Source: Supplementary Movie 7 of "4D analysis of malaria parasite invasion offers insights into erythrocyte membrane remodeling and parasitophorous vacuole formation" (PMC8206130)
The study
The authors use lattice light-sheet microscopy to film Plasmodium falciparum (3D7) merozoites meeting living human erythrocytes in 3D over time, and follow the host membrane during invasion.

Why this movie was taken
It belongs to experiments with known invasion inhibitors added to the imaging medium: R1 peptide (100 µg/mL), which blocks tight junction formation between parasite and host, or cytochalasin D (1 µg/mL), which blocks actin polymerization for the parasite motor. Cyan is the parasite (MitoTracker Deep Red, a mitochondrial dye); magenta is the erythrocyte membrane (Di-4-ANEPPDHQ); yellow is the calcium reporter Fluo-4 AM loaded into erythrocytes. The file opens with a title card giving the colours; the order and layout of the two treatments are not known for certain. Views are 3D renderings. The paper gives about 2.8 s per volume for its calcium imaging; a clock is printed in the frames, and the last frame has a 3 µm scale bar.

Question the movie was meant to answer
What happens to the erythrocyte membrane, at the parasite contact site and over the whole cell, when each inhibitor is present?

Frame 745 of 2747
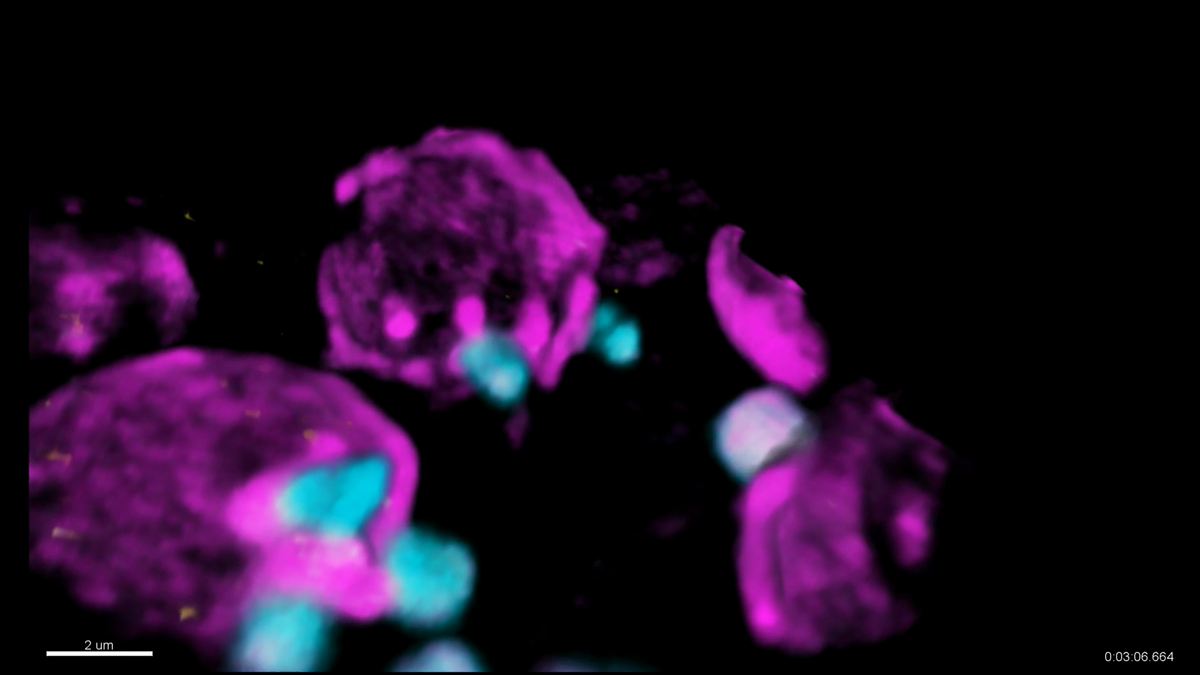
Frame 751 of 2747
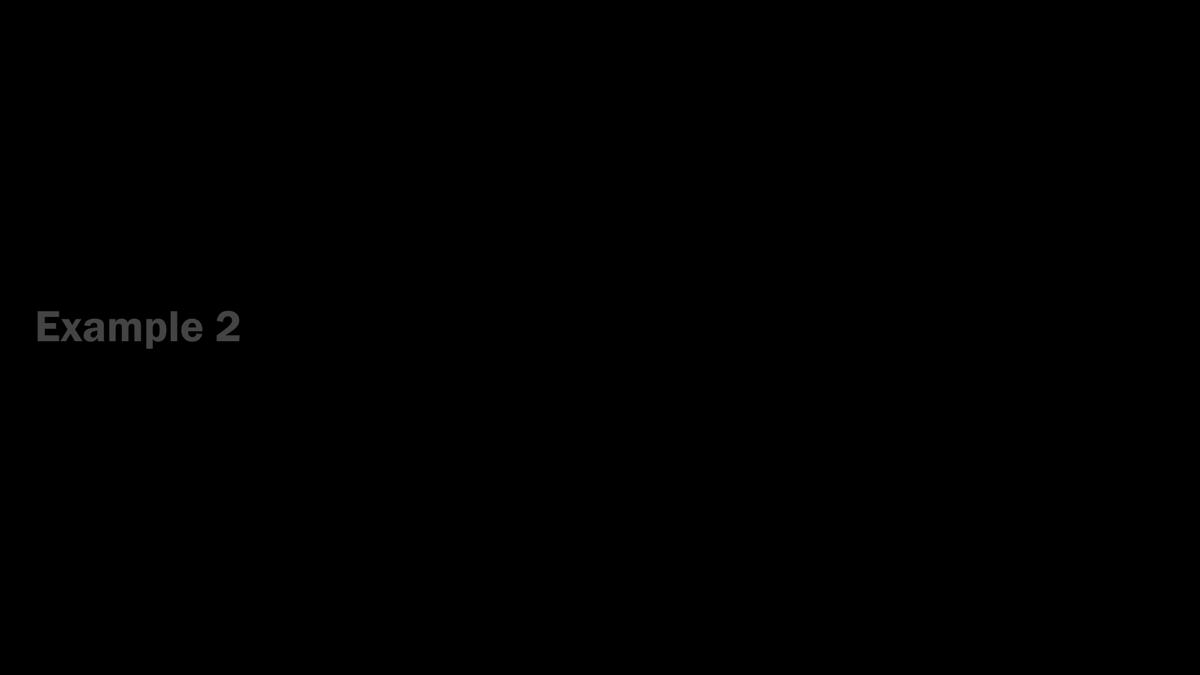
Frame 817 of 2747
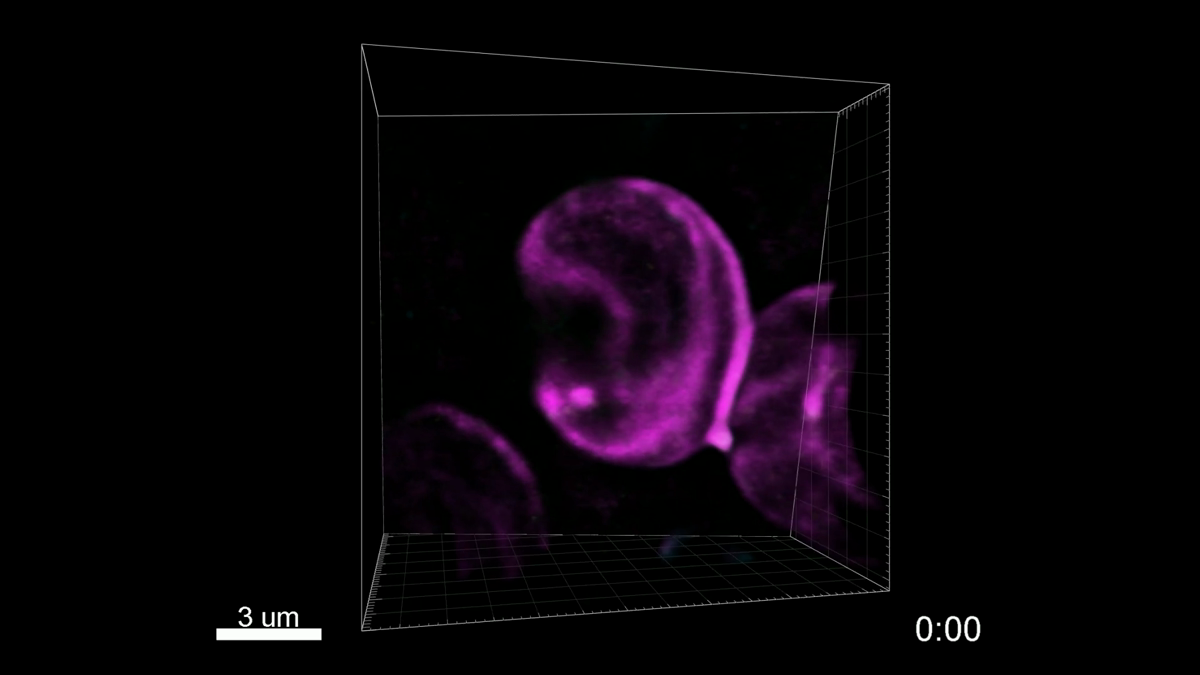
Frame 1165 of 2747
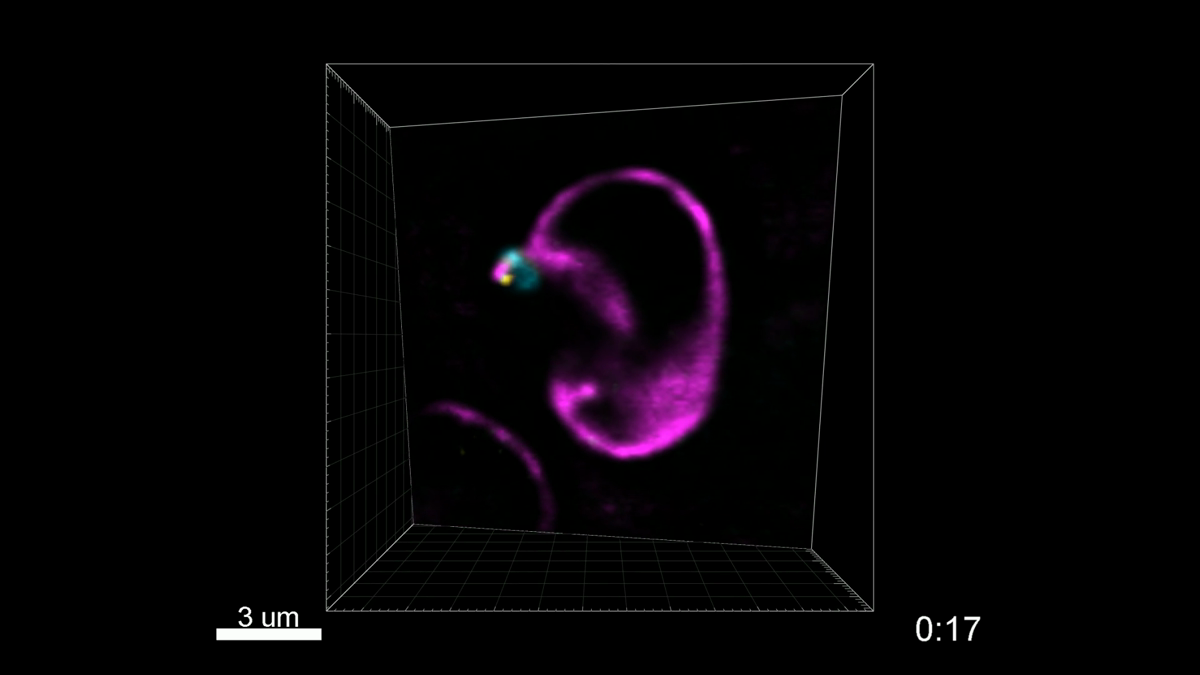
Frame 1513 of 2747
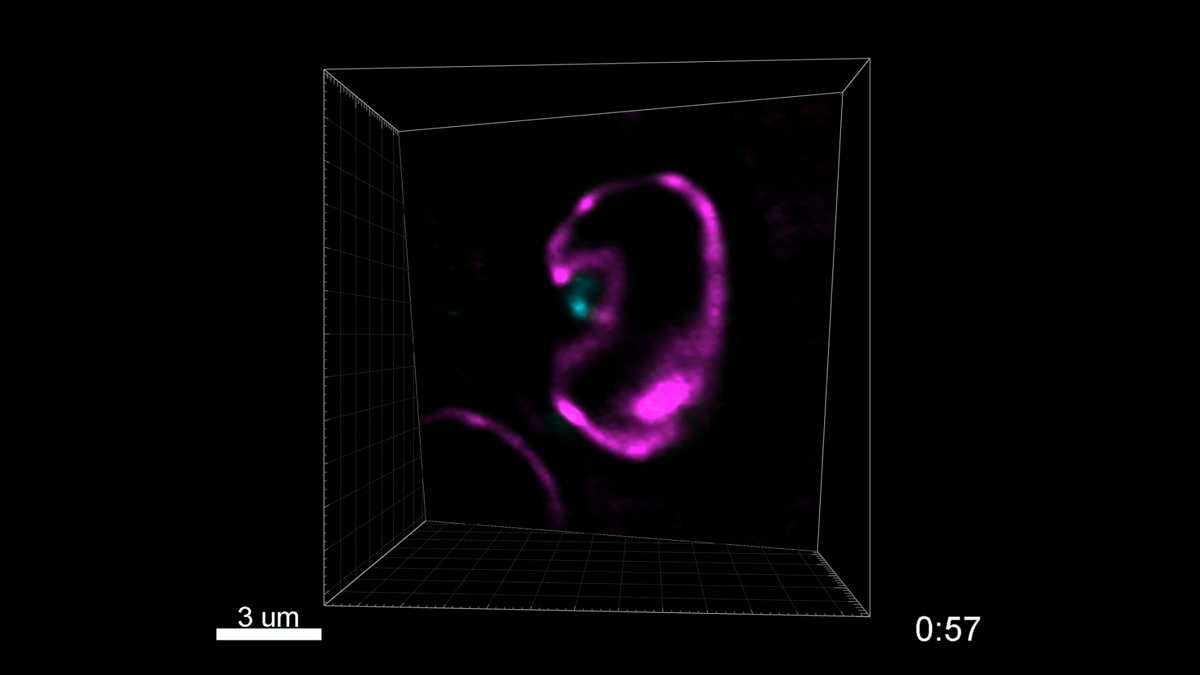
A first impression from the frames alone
The Fluo-4 spot lies at the outer end of a membrane protrusion, away from the host body. Frames: at 0:14 membrane and a discrete Fluo-4 spot appear together on the parasite face away from the host; sections at 0:17 place the spot near the tip of a bent membrane finger continuous with the rim, while the cytosol stays dark. Apical discharge straight into the host would be expected to give signal at the host-facing contact. Inference: the peg may be a narrow compartment that traps erythrocyte cytosol with high calcium, or the parasite may have turned after attachment and dragged its contact site outward.

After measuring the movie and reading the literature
Calcium flash marks the parasite's displaced contact point
In one filmed event, with the malaria parasite blocked from locking onto a red cell, the brief calcium flash at its contact point ended up on the parasite's outer side together with a finger of host membrane; the authors' own supplementary figure prints this same event.

No apical marker or inert dye is available, so parasite orientation and the nature of the Fluo-4 signal are untested. What is seen is one event; the outward position occurs in 1 of 2 R1 flux events examined and 0 of 3 untreated sequences.

The observation is real. In the second R1 example a merozoite touches the rim of a cup-shaped erythrocyte at 0:08-0:11 without visible Fluo-4. At 0:14 a discrete spot and a bright membrane peg are present on its outer side; both persist at 0:17 and, fading, at 0:20, and are gone by 0:23. The many frames at 0:17 are one volume. The spot lies about 0.5 um from the parasite centre, away from the host body, and 0.3-0.5 um from the peg's centre. Along the finger, green stays low until the last few tenths of a micron and peaks at the tip. Equally bright membrane elsewhere shows no yellow. The host interior is dark at this display setting.

The puzzle comes from equating 'away from the host body' with 'away from the host contact'. The finger is host membrane continuous with the rim, and the spot sits where its tip meets the parasite. Supplementary Fig 3b prints the same event: first a rim-facing spot with no peg, then the outward spot with the peg, captioned as flux coinciding with tether formation at the interaction site. The spot's direction from the parasite centre then turns about 60 degrees further from the rim between 0:14 and 0:17 (from a check centroids), and the brightest cyan spot in the parasite turns the same way (by eye). I infer that the contact swung outward with the tether. This favours the first reader's second idea over cytosol trapped along the peg.

Against this: frame 936 at 0:11 shows no spot, so I could not place the earlier printed panel on the clock and rely on the authors' order. Angles are two-dimensional and the view turns slightly. Spot-to-peg distance changes between volumes, so channel offset may affect fine position. The Movie 5 R1 event stayed host-facing, over a bump that remained as a peg.

Fig 4g shows a similar R1 tether carrying RON3, which fits a link between rhoptry release and tethers but does not test this event. An apparently apical punctate Fluo-4 signal that survives AMA1-RON2 blockade was reported in 2015 (PMC4344246). What remains is a geometric footnote to an event the authors already printed.

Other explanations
1. Narrow peg trapping high-calcium erythrocyte cytosol (first reader). FOR: spot at the finger's end, dark cytosol. AGAINST: most of the finger has no signal, and the printed earlier panel has a spot without a peg. About 8% as main cause. A small pocket at the tip, or Fluo-4 entering the rhoptry neck (the authors' model), is compatible with the best explanation and untested.
2. Membrane-dye bleed-through. AGAINST: brightness-matched control negative. About 2%.
3. MitoTracker bleed-through or parasite-intrinsic signal. AGAINST: brightest cyan spot is elsewhere and no yellow at 0:11 or 0:23. About 2%.
4. Channel offset from parasite motion within a volume. Could shift the spot by a fraction of a micron; the outward side holds at 0:14, 0:17 and 0:20, but spot-to-peg distance and direction do change between 0:14 and 0:17, so fine position is not secure. About 5% as whole explanation.
5. Fluo-4 pooling without a calcium rise: not separable here; it concerns the nature of the signal, not its position.

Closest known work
Nearest: PMC8206130 (source, opened): same event, flux with tether, printed in Supp Fig 3b. Left over: only the explicit remark that the spot ends up facing away from the host body, in 1 event.
PMC4344246 (Weiss 2015, passages opened): punctate Fluo-4 at the invasion site, apparently apical, mean 11.3 s, persisting when AMA1-RON2 is blocked; proposes Fluo-4 entering the rhoptry neck through a pore. Differs: brightfield plus Fluo-4, no membrane dye, no tether in the passages read.
PMC9712106 (PCRCR 2022, passages opened): same erythrocyte dyes and lattice light-sheet; keyword passages returned nothing on this arrangement.
PMC2816683 (listing only, not opened): calcium inside merozoites.

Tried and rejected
Yellow-threshold search across Example 2 found pixels only along this site's path as the view turned. The same threshold in Movies 4 and 5 also caught title text and debris, so those movies were judged by eye; no matched distance was measured there. Small yellow blobs elsewhere in the main movie were not verified and are not used as repeats, for or against. Bleed-through rejected by the matched control. Frames 946-1436 as sustained signal rejected: clock fixed at 0:17. Literature searches found no paper on a calcium spot at a tether tip; title and abstract search cannot prove absence.

